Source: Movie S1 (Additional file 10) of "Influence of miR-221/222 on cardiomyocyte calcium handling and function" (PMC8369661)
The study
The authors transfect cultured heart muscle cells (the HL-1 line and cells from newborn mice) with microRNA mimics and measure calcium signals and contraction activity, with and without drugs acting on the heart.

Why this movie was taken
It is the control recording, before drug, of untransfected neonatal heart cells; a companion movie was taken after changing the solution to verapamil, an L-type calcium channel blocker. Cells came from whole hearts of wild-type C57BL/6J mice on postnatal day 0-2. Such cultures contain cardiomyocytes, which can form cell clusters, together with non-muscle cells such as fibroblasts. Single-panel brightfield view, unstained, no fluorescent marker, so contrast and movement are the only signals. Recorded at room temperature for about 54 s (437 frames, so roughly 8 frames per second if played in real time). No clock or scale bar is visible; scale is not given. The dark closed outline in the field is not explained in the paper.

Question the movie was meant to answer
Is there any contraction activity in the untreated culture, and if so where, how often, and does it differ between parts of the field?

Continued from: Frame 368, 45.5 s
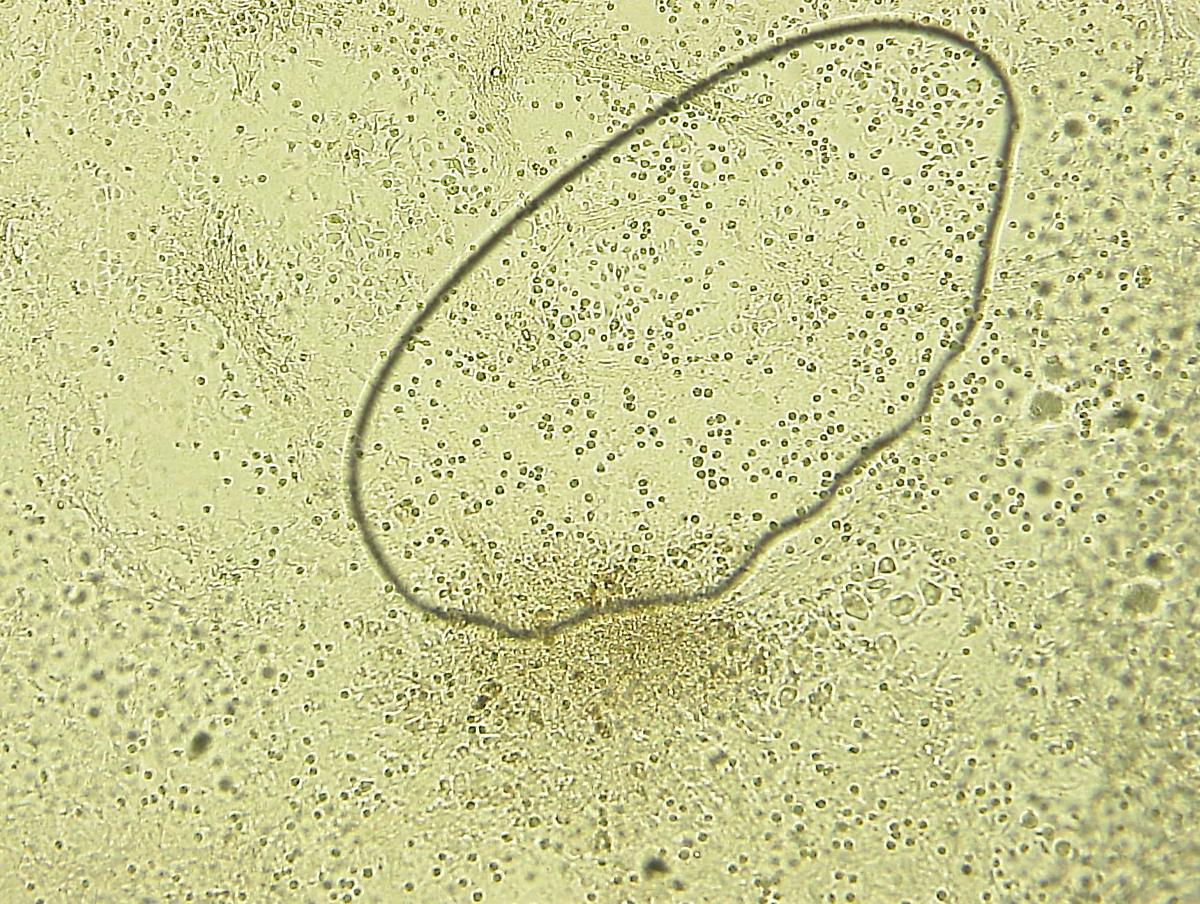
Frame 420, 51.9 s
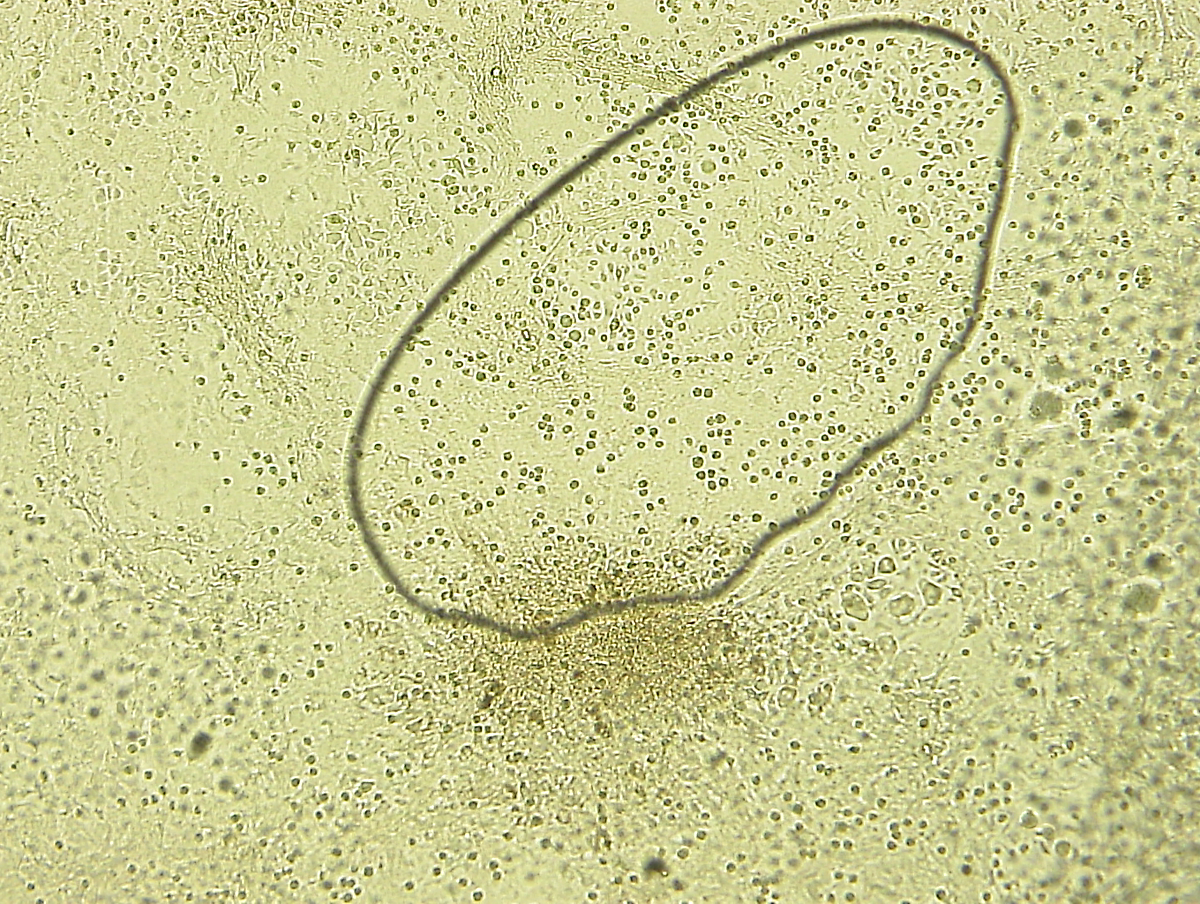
The dense cluster contracts seven times, at 45.6, 46.1, 47.4, 48.8, 49.9, 50.4 and 51.9 s, so the untreated muscle is still beating near the end of the control recording. Close pairs return at 45.6 and 46.1 s and at 49.9 and 50.4 s, 0.5 s apart, and the other intervals are 1.1 to 1.5 s. At 51.9 s its tissue darkens and bunches, its side margin becomes denser, the dark patch in its upper part fades and its flank cells shift inward, while the outline and distant round cells stay put.

The movement is as large as in the clear beats before it, which suggests that pacemaking, L-type calcium entry and calcium reloading have not run down, giving a baseline for verapamil that is sustained but irregular. Relaxation after this last beat is not yet seen.

The far band continues every 1.1 to 1.2 s, at 46.3, 47.4, 48.6, 49.7 and 50.8 s, with the outer bundle within about an eighth of a second of it. After the early beat at 45.6 s the cluster no longer follows them at a fixed delay, so any coupling between them is too weak to hold one rhythm.

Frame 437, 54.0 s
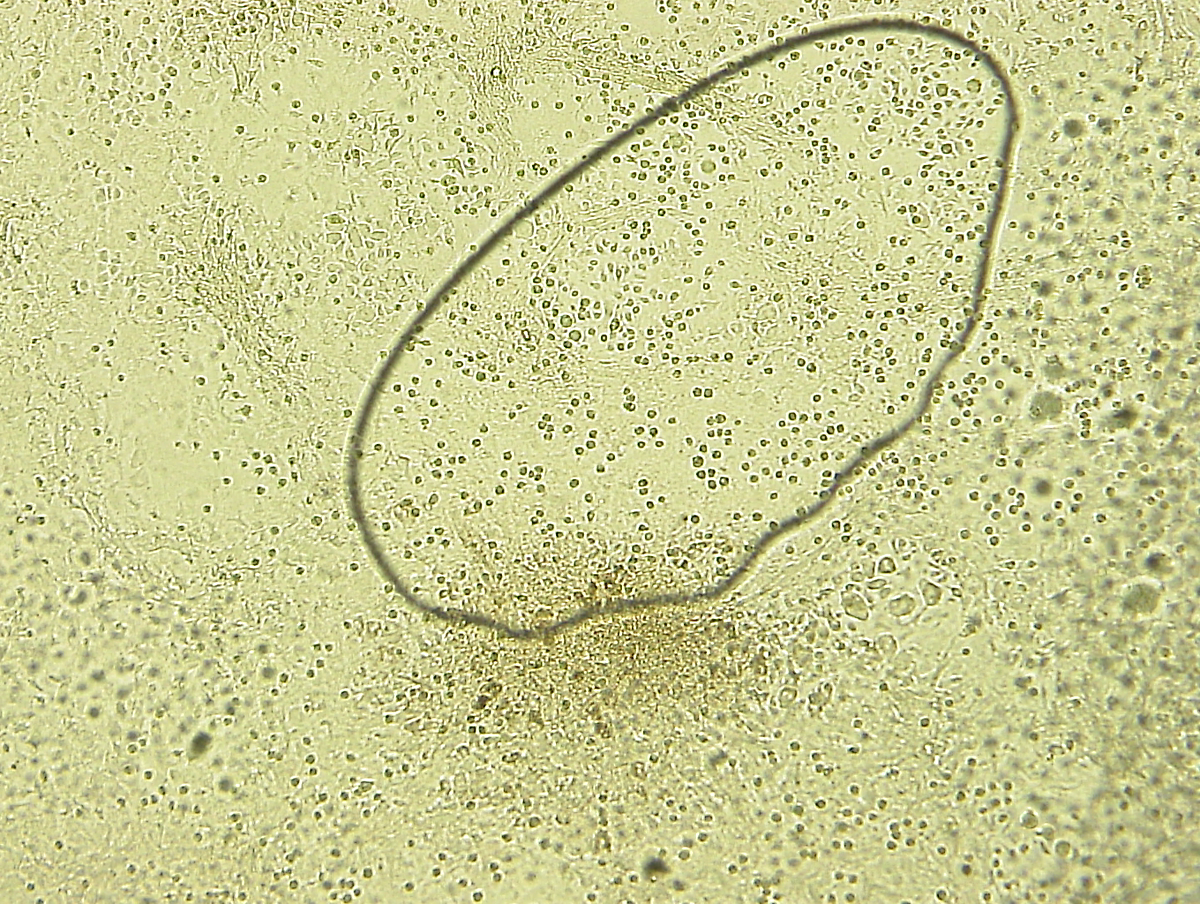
The dense cluster releases its 51.9 s contraction within one frame step, twitches weakly at about 52.3 s, contracts fully at 53.5 s and is at rest when the recording ends. The 52.3 s movement is small in the cluster itself but clearer in the patch beyond the large clear cells, so it is probably an early extra beat that frames of this spacing caught late or that recruited the muscle only partly. Calcium is probably cleared quickly after each twitch, since the tissue returns to the same loose shape.

The far band contracts at 52.0 and 53.0 s, and the outer bundle at 52.0, 53.3 and 53.6 s, so these strands are still active too.

Overall, the untreated culture beats spontaneously and repeatedly at several sites, with full relaxation and no visible rundown. The cluster is the largest and most irregular of them, the far band the steadiest, and all probably contain cardiomyocytes. The round cells and the large clear cells show no contraction. Slowing or loss of these twitches in verapamil would support dependence on L-type calcium entry, but is not tested here.

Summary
Neonatal heart cells can beat without a nerve or stimulus. In cardiomyocytes generally, pacemaker depolarisation opens L-type channels, the entering calcium releases more from the sarcoplasmic reticulum, myofilaments shorten, and calcium removal relaxes them. Here only shortening and relaxation are visible.

The dense cluster at the lower edge of the outline beats from 1.1 s to 53.5 s, about 49 times. Its flanks all draw inward, by up to about a third of a round cell's width, and its core darkens slightly. Around 40.5 s, shortening and nearly all of the release took about a quarter of a second, so this is a phasic twitch, probably shared through gap junctions. Twelve times a second beat follows within 0.25 to 0.5 s; the one at 52.3 s is weak and the least certain.

A fibrous band crossing the far end of the outline and a bundle outside it also contract, each toward its own centre, about 46 and 55 times. They are therefore probably muscle. The cluster returns to the same resting shape to the end, and twitch size does not fall, so no contracture or rundown is seen.

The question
The movie answers it. Contraction activity is present: the untreated culture beats spontaneously throughout, at several sites.

How often: the cluster averages about 55 beats per minute if playback is real-time. Its unpaired beats are usually 1.4 s apart, about 44 per minute, and the close pairs raise the average. The far band beats at about 52 per minute, with intervals of 1.0 to 1.2 s. The outer bundle averages about 60 per minute, because it adds extra twitches. Beats were followed at 8 frames per second, so twitch height and lags below an eighth of a second are not resolved.

The activity does differ across the field. The cluster is irregular and often paired, the far band regular, and the two are not in step overall: the band contracts while the cluster is relaxed at 40.4 and 41.6 s. Flat cells elsewhere, round cells and large clear cells show no contraction of their own. The drug effect is not tested here.

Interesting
1. The cluster and the far band keep separate rhythms at similar rates, while the outer bundle follows nearly every band beat and adds others. The bundle also coincides with the cluster somewhat more often than chance would give. It may lie between two weakly linked pacemaker regions. In other work, heart muscle groups joined through fibroblasts synchronised but sometimes lost step [PMC3123623]. I am sure of the separate rhythms, less so of the coupling. Calcium imaging with connexin-43 staining, and cutting the tissue between sites, would test it.

2. The cluster often beats in close pairs, yet a patch inside the outline twitches once per pair in all twelve. Early excitations may reach it while it is refractory, or fail to conduct. The source of the second beat, an echo, a second pacemaker or an after-depolarisation, is a guess. Faster voltage and calcium imaging would separate these.

3. A patch beyond the group of large, clear, bright-rimmed cells contracts toward its own centre with every cluster beat, while the clear cells hardly move. It is probably muscle excited with the cluster by a path around or beneath them. The clear cells may be swollen, injured cells or a distinct non-muscle type. I am sure of the timing, not of their identity. Viability dye, lineage markers and troponin staining would test it.

